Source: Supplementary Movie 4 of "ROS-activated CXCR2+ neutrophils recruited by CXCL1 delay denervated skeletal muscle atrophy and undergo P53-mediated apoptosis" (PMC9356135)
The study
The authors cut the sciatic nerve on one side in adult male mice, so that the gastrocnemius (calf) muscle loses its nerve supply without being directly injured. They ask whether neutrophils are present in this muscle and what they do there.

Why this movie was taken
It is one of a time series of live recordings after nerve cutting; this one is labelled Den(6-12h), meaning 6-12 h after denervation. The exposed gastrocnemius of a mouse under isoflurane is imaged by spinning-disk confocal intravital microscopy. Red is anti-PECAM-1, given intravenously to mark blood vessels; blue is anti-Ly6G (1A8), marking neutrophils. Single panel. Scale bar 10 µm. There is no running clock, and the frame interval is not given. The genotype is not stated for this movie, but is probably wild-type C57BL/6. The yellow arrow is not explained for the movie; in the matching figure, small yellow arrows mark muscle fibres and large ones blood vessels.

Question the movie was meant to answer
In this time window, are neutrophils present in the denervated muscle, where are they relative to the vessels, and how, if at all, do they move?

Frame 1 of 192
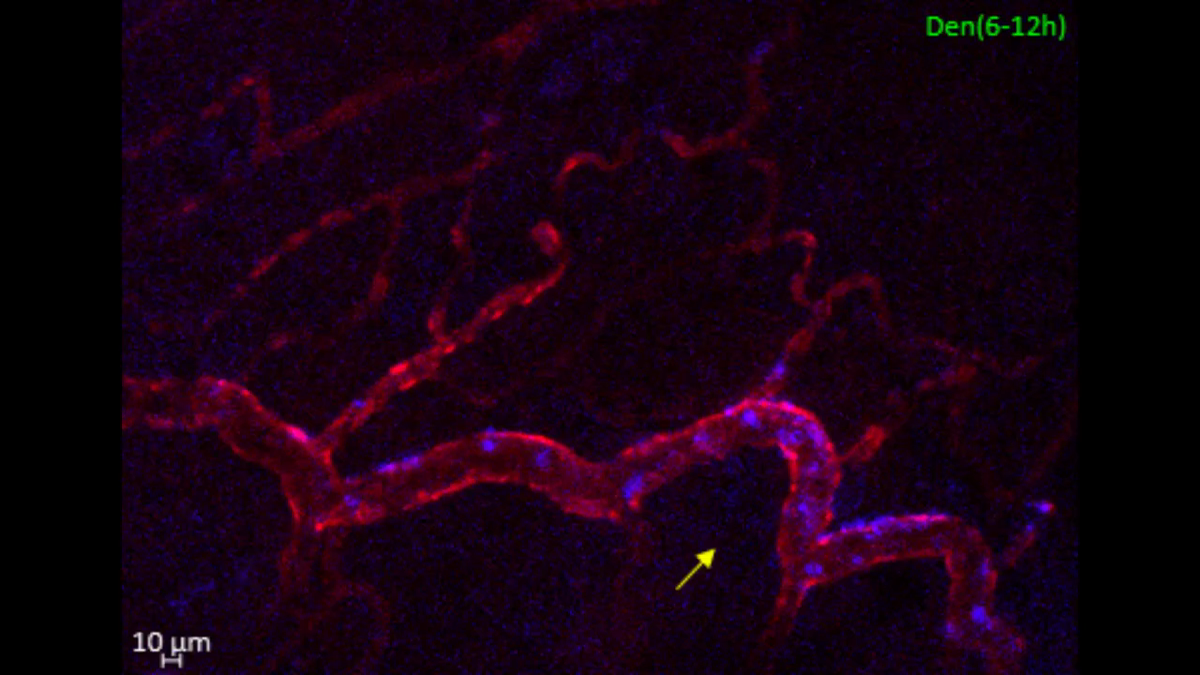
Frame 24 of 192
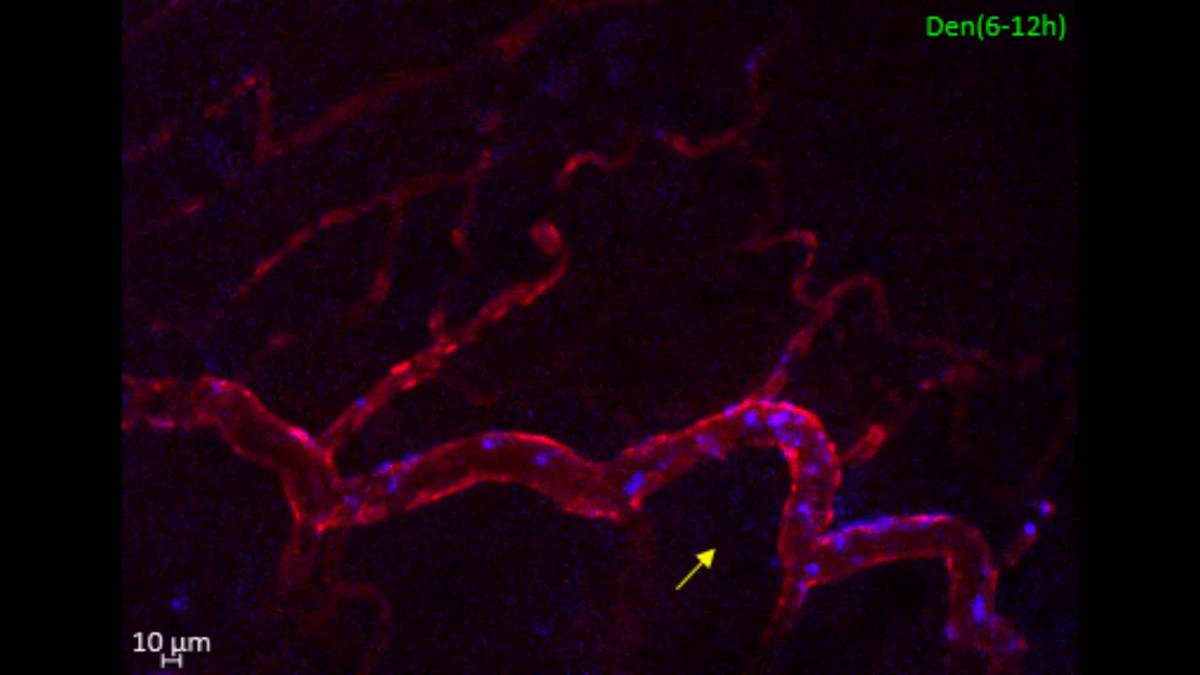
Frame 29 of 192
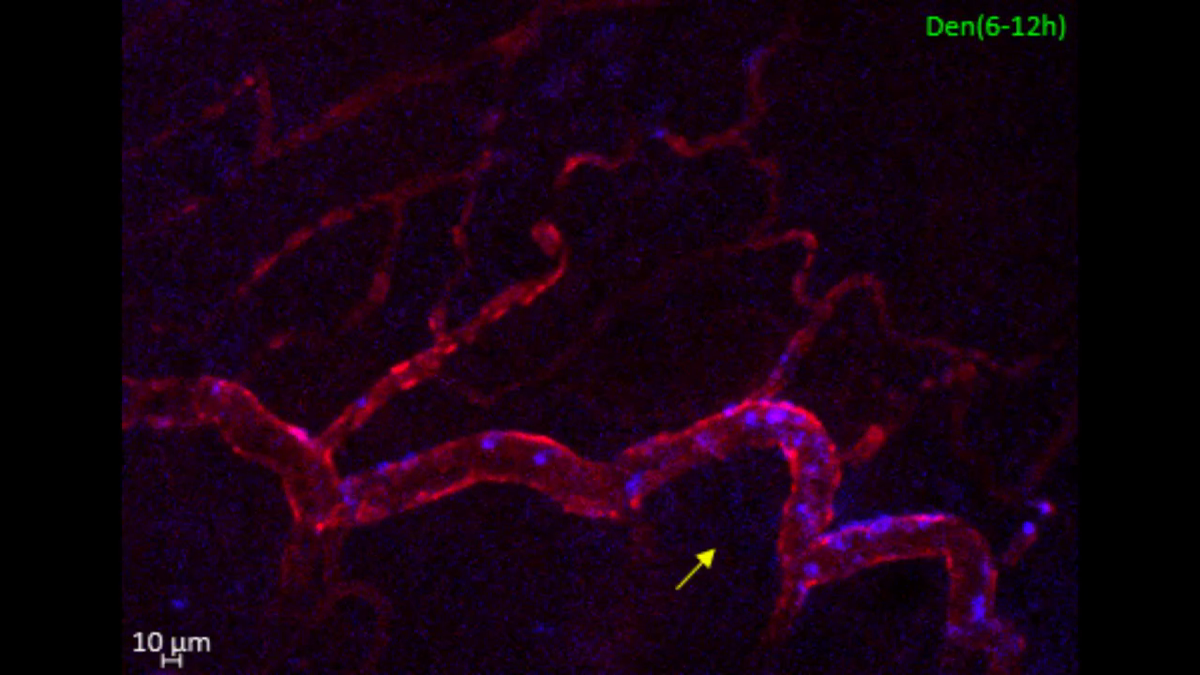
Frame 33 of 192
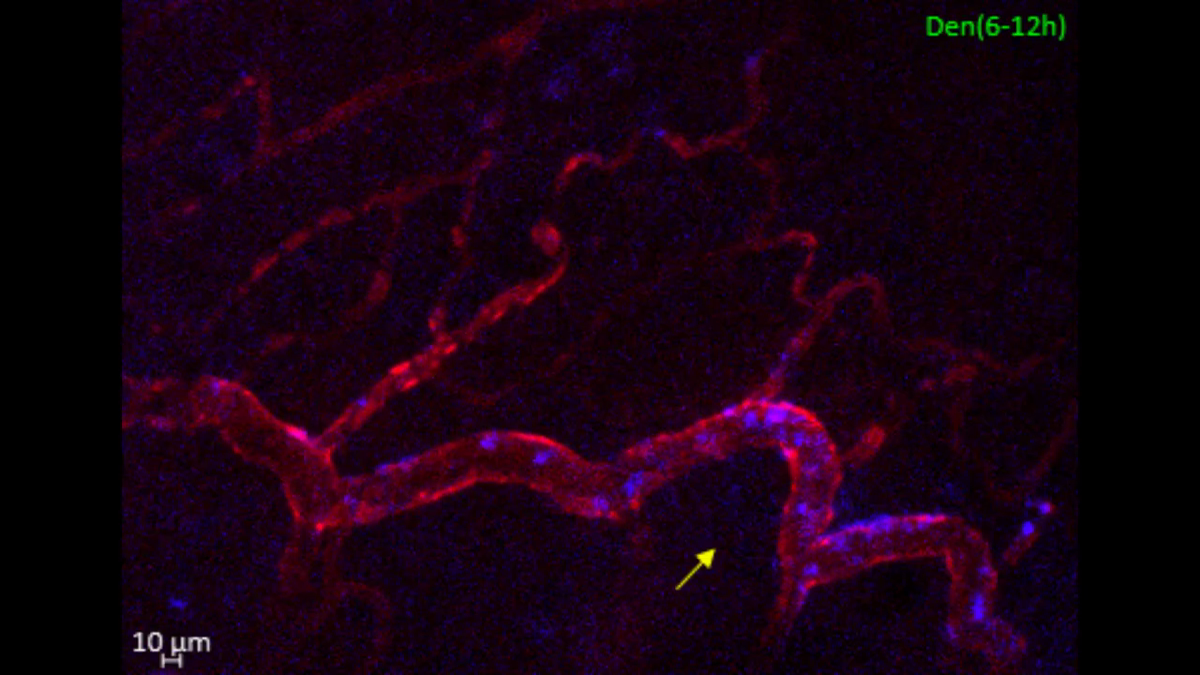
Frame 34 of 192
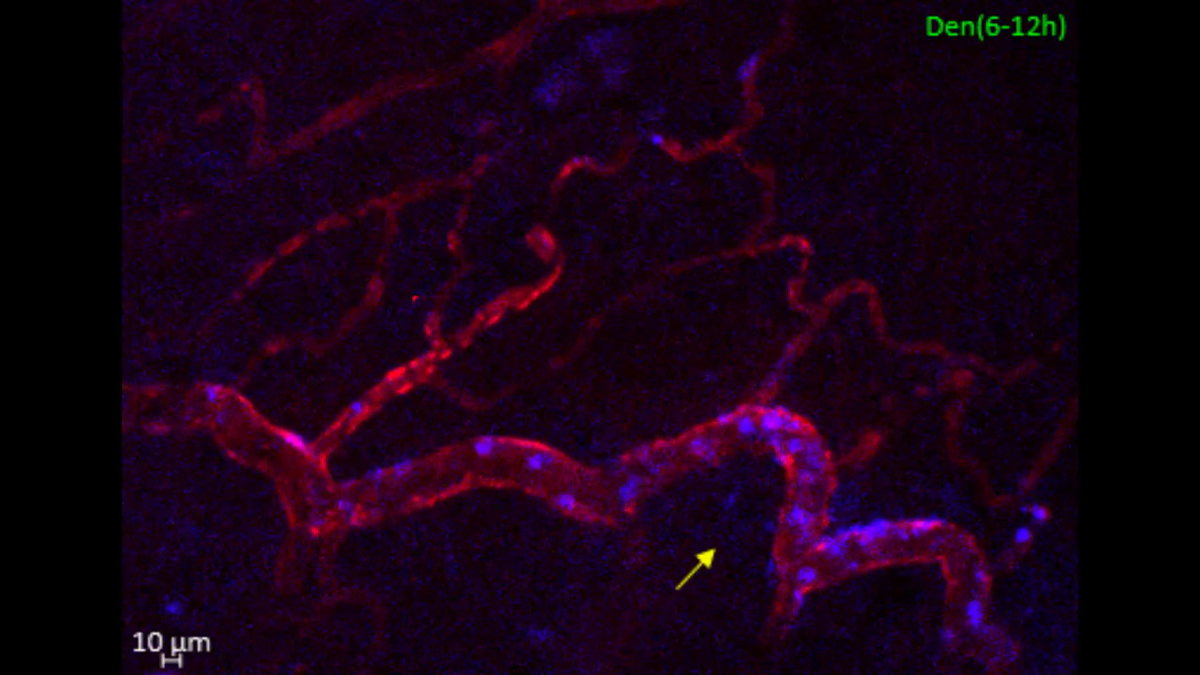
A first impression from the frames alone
A neutrophil crawls out of reach of the venule, apparently against drainage, changing shape as it goes. Seen: an elongated Ly6G signal near the branch mouth moves outward over the whole movie, about 40 µm in total. It compacts into a bright body around frames 121-137, dims near the kink (142-159) and lengthens past it by 180-192. Rollers in the main vessel all run away from the bend, so if this branch feeds the venule the cell moves against flow. Inference: integrin-driven reverse crawling, patrolling of capillaries, or migration in a stalled capillary. Movement just outside the lumen, along the capillary, would look the same and would mean a crossing had already happened. It may also be more than one cell in sequence. Stretching at narrow points and rounding between them suggests an active cell in a tight channel.

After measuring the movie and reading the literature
A neutrophil creeps up a side branch
In one calf muscle 6-12 h after its nerve was cut, one stretched-out neutrophil slowly works its way along a side branch, away from the main vein and into one arm of a capillary fork, but the movie cannot show which way blood flowed there or whether the cell was inside the vessel.

Three tests that the strong claim needs cannot be run on these files: flow direction in the branch, position relative to the vessel wall, and comparison with sham muscle. What follows concerns one cell.

After the sciatic nerve is cut, neutrophils gather in calf-muscle venules. Here one Ly6G signal appears to go the other way, along a side branch and into a capillary arm. That movement is real. After drift correction, a kymograph shows one unbroken track; its centre advances about 45 um in 192 frames and its leading edge from 45 to 84 um, above off-vessel controls. It is nearly 30 um long for about 70 frames, with front and rear foci joined by a dim bridge, then compacts, and finally bends into the left arm of the fork. Rear signal falls as front signal rises, with a roughly steady total to frame 144. This favours one cell drawing in a long tail, but two cells in tandem are not excluded. The later dip and recovery is probably, not certainly, a focus change.

Whether it is inside the vessel is unresolved. It sits about 2 um to one side of the red signal, and up to 4 um near the kink. The cell-free branch in two earlier movies shows a similar shift between channels, but the vacated branch in this movie does not. Anti-Ly6G was applied topically, so labelling does not settle it.

'Against drainage' is weaker. Rollers pass through the bend from lower right to left, over 100 times faster than this cell. They mark the trunk as a venule, and the branch joins like a tributary, so outward is probably upstream anatomically. But no passing cell reveals branch flow in any of three recordings, and the capillary may be stalled.

The counts do not support a general behaviour. One of three side-branch signals moves outward; a second moves toward the trunk and a third stays still. Slow crawlers in the trunk drift mostly downstream. The branch had no travelling cell at 2-3 or 3-6 h.

The paper says only that neutrophils rolled and crawled, and Fig. 3 does not mark the branch. Elongated neutrophils crawling in capillaries are known from infected skin, upstream crawling from flow chambers, and arm choice at forks from liver and lymph node. What is left is the setting: sterile denervated muscle, one cell. A tracer with z-stacks on this branch, and sham muscle, would be the next test.

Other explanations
(1) Two neutrophils in tandem, the rear one fading or leaving focus near frame 104 (25%). For: two foci, 33-104. Against: dim bridge, signal moving from rear to front. The front object's outward movement stands either way.
(2) Cell just outside the wall or under the endothelium (25%). For: one plane, 2-4 um sideways offset, topical antibody. Against: follows branch and fork; part of the offset is probably between channels. Not excluded.
(3) Passive pushing by outward branch flow (10%). Against: slow, shape-changing motion and tributary geometry. Not excluded, as flow was not measured.
(4) Stalled capillary, compatible with crawling (50% as a condition). For: no cell passes in the branch. Against: scarce labelled cells may simply not have passed.
(5) Drift, bleed-through or display artefact (<2%). Registration and off-vessel controls reject it. Red co-variation (slope 0.16) resembles that of transient trunk signals (0.13): bleed-through or neutrophil PECAM-1.
(6) Unrelated cells appearing at successive positions (<5%): against it, the unbroken kymograph.
Rivals overlap and do not sum to one.

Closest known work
PMC4192594 (opened, passages read; Harding 2014): nearest. SD-IVM with PECAM-1; sausage-shaped neutrophils crawl back and forth in skin capillaries under 10 um wide through beta2 and alpha4 integrins, with occlusion; not seen with sterile beads. Same: elongated cell crawling along a narrow vessel. Different: S. aureus in skin, many cells; here one cell in sterile denervated muscle, starting at a venule branch mouth. That setting is all that is left as new.
PMC10503216 (opened, passages read; Gronloh 2023): in vitro, half of long-crawling neutrophils go against flow, ICAM-2 dependent. Different: flow chamber with known flow.
PMC7220926 (opened, passages read; Wang 2020): successive neutrophils at capillary bifurcations in liver, lymph node and microchannels. Same: choosing an arm. Different: pairs of cells and a chemoattractant.
PMC10651737 (abstract opening only): review of upstream leukocyte migration.
PMC4010495 and PMC6303217 (abstract openings only): neutrophil recruitment or crawling in muscle vessels.

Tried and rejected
Drift as the source of motion: rejected by registration. Placing the cell in the lumen from its cross-section: failed, because the offset control agrees in M2 and M3 but not within this movie. Probing of the right arm: hinted at by the right-path kymograph, but right-arm boxes stayed at background. Branch flow from fast transients: none convincing in M2, M3 or another tributary, though the same kind of measurement shows rollers clearly in the trunk. General outward bias of side-branch cells: rejected; the lower-right cell extends toward the trunk (near edge 33 to about 12 um from path start, then stalls) and its neighbour is static. Absolute speed: impossible without a frame interval.

